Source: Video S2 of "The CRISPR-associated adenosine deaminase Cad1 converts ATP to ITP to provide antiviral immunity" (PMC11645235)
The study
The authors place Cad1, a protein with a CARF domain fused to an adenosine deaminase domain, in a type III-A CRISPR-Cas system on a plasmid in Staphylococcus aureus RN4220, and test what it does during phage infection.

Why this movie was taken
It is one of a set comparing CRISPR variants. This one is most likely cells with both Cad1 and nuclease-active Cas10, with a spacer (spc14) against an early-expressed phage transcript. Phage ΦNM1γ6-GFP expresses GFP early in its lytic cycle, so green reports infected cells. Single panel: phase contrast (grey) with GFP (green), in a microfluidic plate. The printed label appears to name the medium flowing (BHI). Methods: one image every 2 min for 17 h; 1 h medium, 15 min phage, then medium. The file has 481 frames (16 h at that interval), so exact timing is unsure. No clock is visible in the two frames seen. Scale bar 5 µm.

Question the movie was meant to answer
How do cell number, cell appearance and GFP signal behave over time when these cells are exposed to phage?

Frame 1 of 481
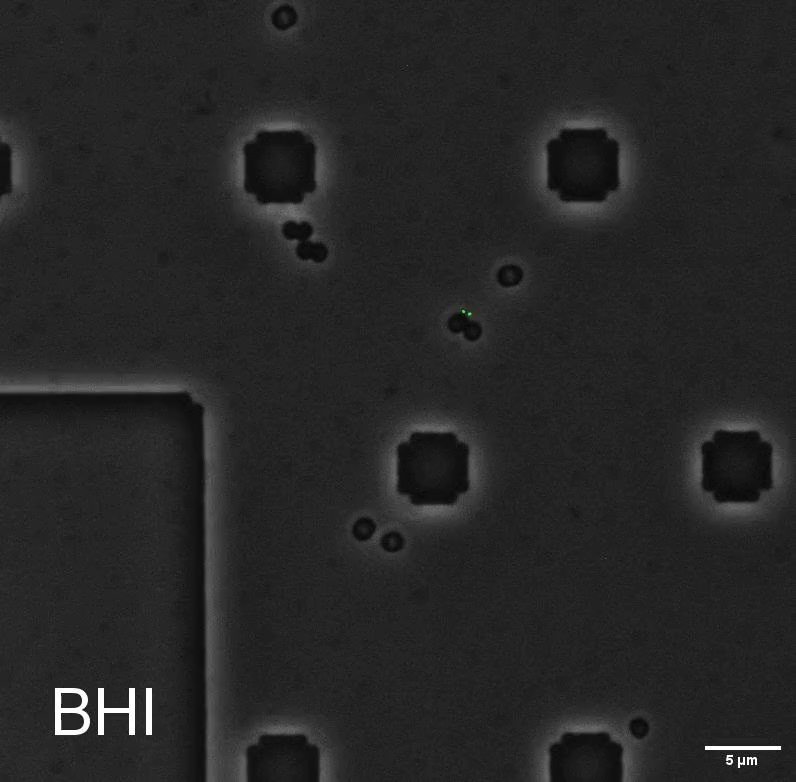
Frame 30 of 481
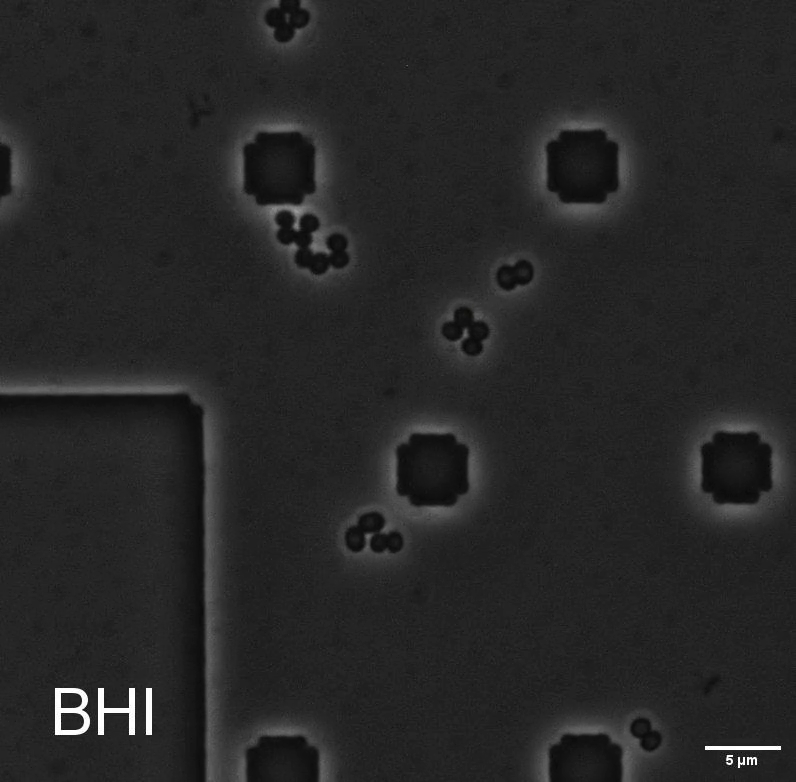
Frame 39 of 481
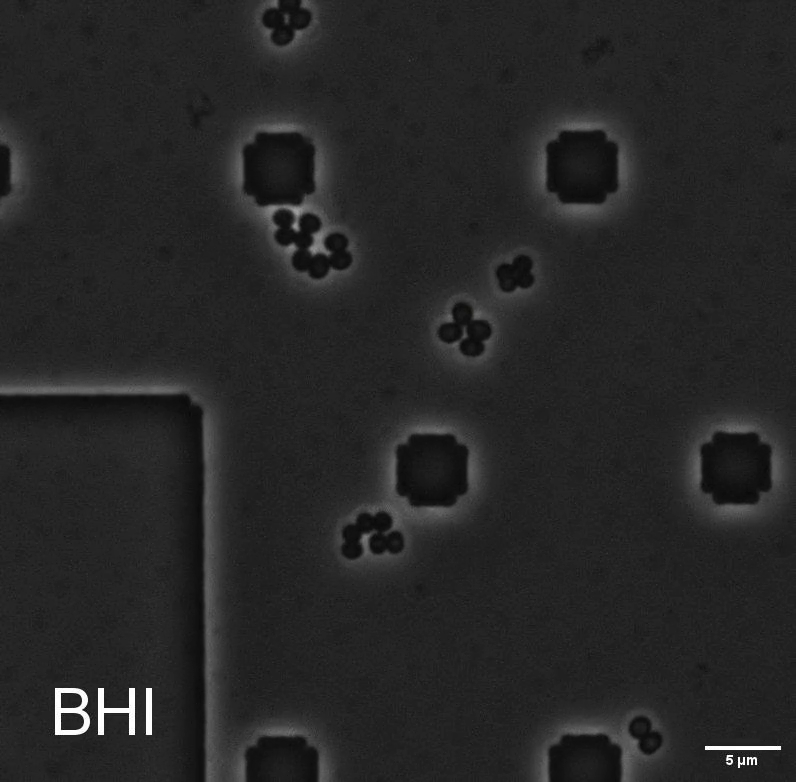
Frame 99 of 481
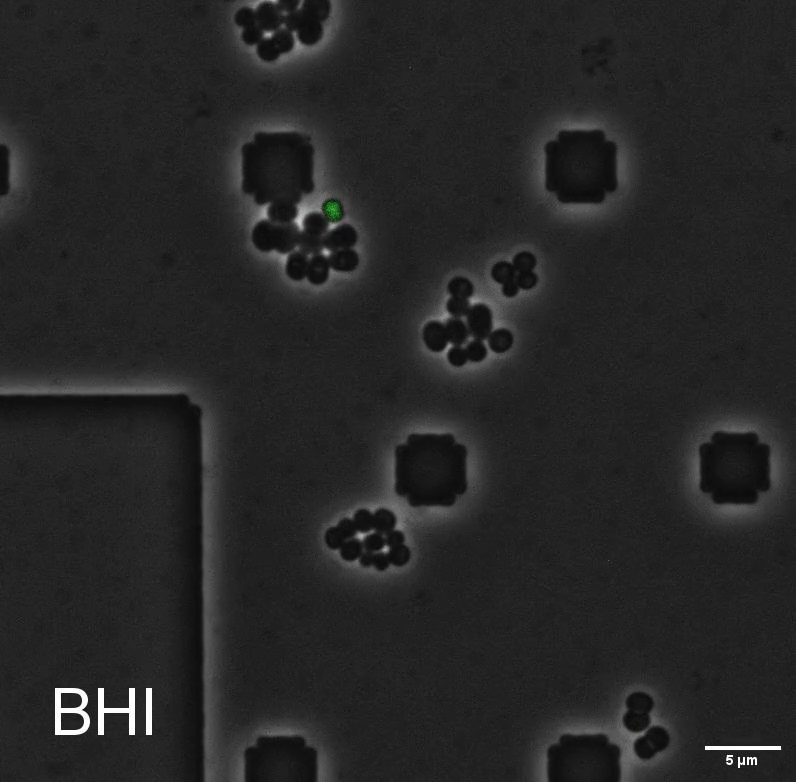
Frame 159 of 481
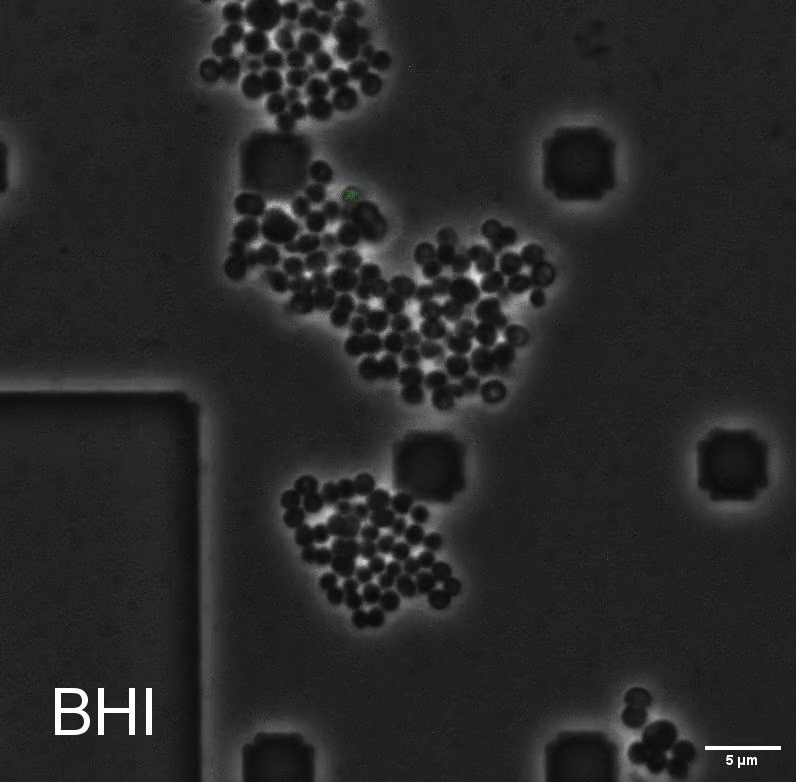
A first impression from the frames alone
Two kinds of post-phage delay: one microcolony stops growing while its neighbours enlarge with delayed division. Seen: the tetrad forms during phage exposure, and its cells stay small with almost unchanged outlines until about frame 99-110, when one cell enlarges and divides. Over the same period, cells a few micrometres away become clearly larger while dividing slowly. Inference: these may be different states. A stop in both growth and division could reflect nucleotide or energy disturbance, as might follow Cad1 activity. Enlargement without division could reflect DNA damage or a division block, as might follow Cas10 DNase activity. All the cells share chamber and medium, so a uniform medium-change shock explains the difference poorly. None of the tetrad shows GFP, so its infection is unproven.

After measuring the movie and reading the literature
Small cell cluster keeps growing after phage
A four-cell cluster that seems to stop growing after phage exposure in fact slowly gains area, at a relative rate overlapping that of its neighbours, although one of its four cells hardly grows; the movie does not show two kinds of arrest.

The first reader proposed two kinds of delay after phage: a small tetrad that halts growth and division, beside neighbours that enlarge but divide late. The tests that would settle cause (no phage, deaminase-dead Cad1, markers of infection, ATP and DNA damage) cannot be run on these files, so no mechanism is tested here.

What is seen is partly right. One tetrad arises while phage flows. Its four cells are small, without displayed GFP, and stay four until about frame 120-124.

'Stops growing' fails on measurement. From frame 41 to 100 the tetrad gains x1.68 in area, resembling 2 of 3 neighbouring clusters (x1.59 and x1.72); the central foursome reaches x2.24. The under-pillar figure is somewhat understated by segmentation loss. To frame 85, the 4 tetrad lineages grow 1.09-1.95 fold and 16 neighbour lineages 1.11-2.60 fold; one distribution is preferred over two. This meets the reader's refuting condition, though 20 related lineages give limited power.

Several results go against a plain 'no difference'. At frame 85 the tetrad has the lowest fold of the four clusters at every threshold, by a small margin; it adds fewer pixels (p = 0.04); its division pause is the longest counted; and 1 of its 4 cells hardly grows through frame 114 and is still small at 160.

The likeliest reading is birth size. The tetrad cells were newborn, near 150 px, when neighbours were 260-410 px, so a similar relative rate adds few pixels and division comes late. Its first cell to divide enlarged to about 620 px, the form assigned to the other class, and 2 of 4 roughly doubled. The states therefore do not sort by microcolony. Graded infection or clearance is the main rival and may contribute.

None of the other four movies repeats this condition. In one MMC6 cluster with nuclease-dead Cas10, area plateaus over frames 55-85 while the cells visibly stall, with later scatter; the measure can register a stop, but noisily.

Figure 7E shows this field, and the text says these cells continue growing; the slowdown is not discussed, though Figure 7A has a slight Cad1 lag. The nearest known result, from the same laboratory, is a minor division stall then vigorous growth with an early-transcript spacer and Csm6 (PMC11708336). Division lag in part of a CRISPR-immune population is known in Pseudomonas (PMC12409350). What remains new is one unmarked, non-growing cell. The two-class claim is not supported.

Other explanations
1. Graded differences in phage dose or clearance time, with an occasional arrested cell, as the main cause of the tetrad's lag: about 20%. For: one bright and one faint GFP cell under the pillar show uneven infection; lineage folds spread 1.1-2.6; the tetrad's pause is longest. Against: no infection marker in dark cells, so untested.
2. Two distinct states, growth stop (Cad1/ITP) v division block (Cas10 DNase): about 5%. For: the paper shows Cad1 makes ITP and arrests growth; 1 of 4 tetrad cells hardly grows. Against: folds overlap and one distribution fits better; 1 of 4 tetrad cells shows the supposed other form; 2 of 4 roughly double. Cause untested.
3. Segmentation, focus or halo artefact: about 4%. Tetrad fold agrees over four thresholds and background is stable (median 36 to 34), but projected area is not volume, area drops at division (737 to 578-603 px), and the under-pillar area is understated late.
4. Medium-switch shock as cause of the difference: about 1%. As a contributor to the shared slowdown it cannot be excluded without a no-phage run.

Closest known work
NEAREST: PMC11708336 (opened). Same laboratory, S. aureus type III-A with Csm6. With early-transcript spacer spc36 and active Cas10, some cells showed dim fluorescence, 'with most staphylococci displaying a minor division stall that was followed by vigorous proliferation'. Same: transient stall, mostly dark cells, recovery. Differs: Csm6 not Cad1, phage NM4, no cell-area analysis seen in the passages read. Left as new: only area traces for one field with Cad1, and one unexplained non-growing cell.
PMC12409350 (opened): CRISPR-immune Pseudomonas; phage causes division lag, filamentation and SOS in a subpopulation. Differs: organism, CRISPR type, SOS measured.
PMC11645235 (source, opened): Cad1 arrest reported for GFP-positive Cas10HD cells and an inducible target, not for this condition.
PMC10561596 (not opened; abstract): single-cell variability of CRISPR clearance in E. coli.

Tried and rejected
A fixed dark threshold lost cells in the bright halo; replaced by a halo-relative one. In a check the lower-left box was misplaced and the bottom-right cluster is cut by frame and pillar; neither is used (lower-left redone). Overlap tracking loses or swaps tetrad cells after about f86, so lineage statistics stop at f85; the f90 line of a check is discarded for that reason. Hand-seeded tracking failed before f90 for several tetrad cells but works at f114. Excluded from the lineage test: one neighbour lost when it turned green, one touching the pillar (x1.89 by f85), and all bottom-right lineages. GFP-merged clusters in MMC7 and MMC3 are unusable for area after about f50.

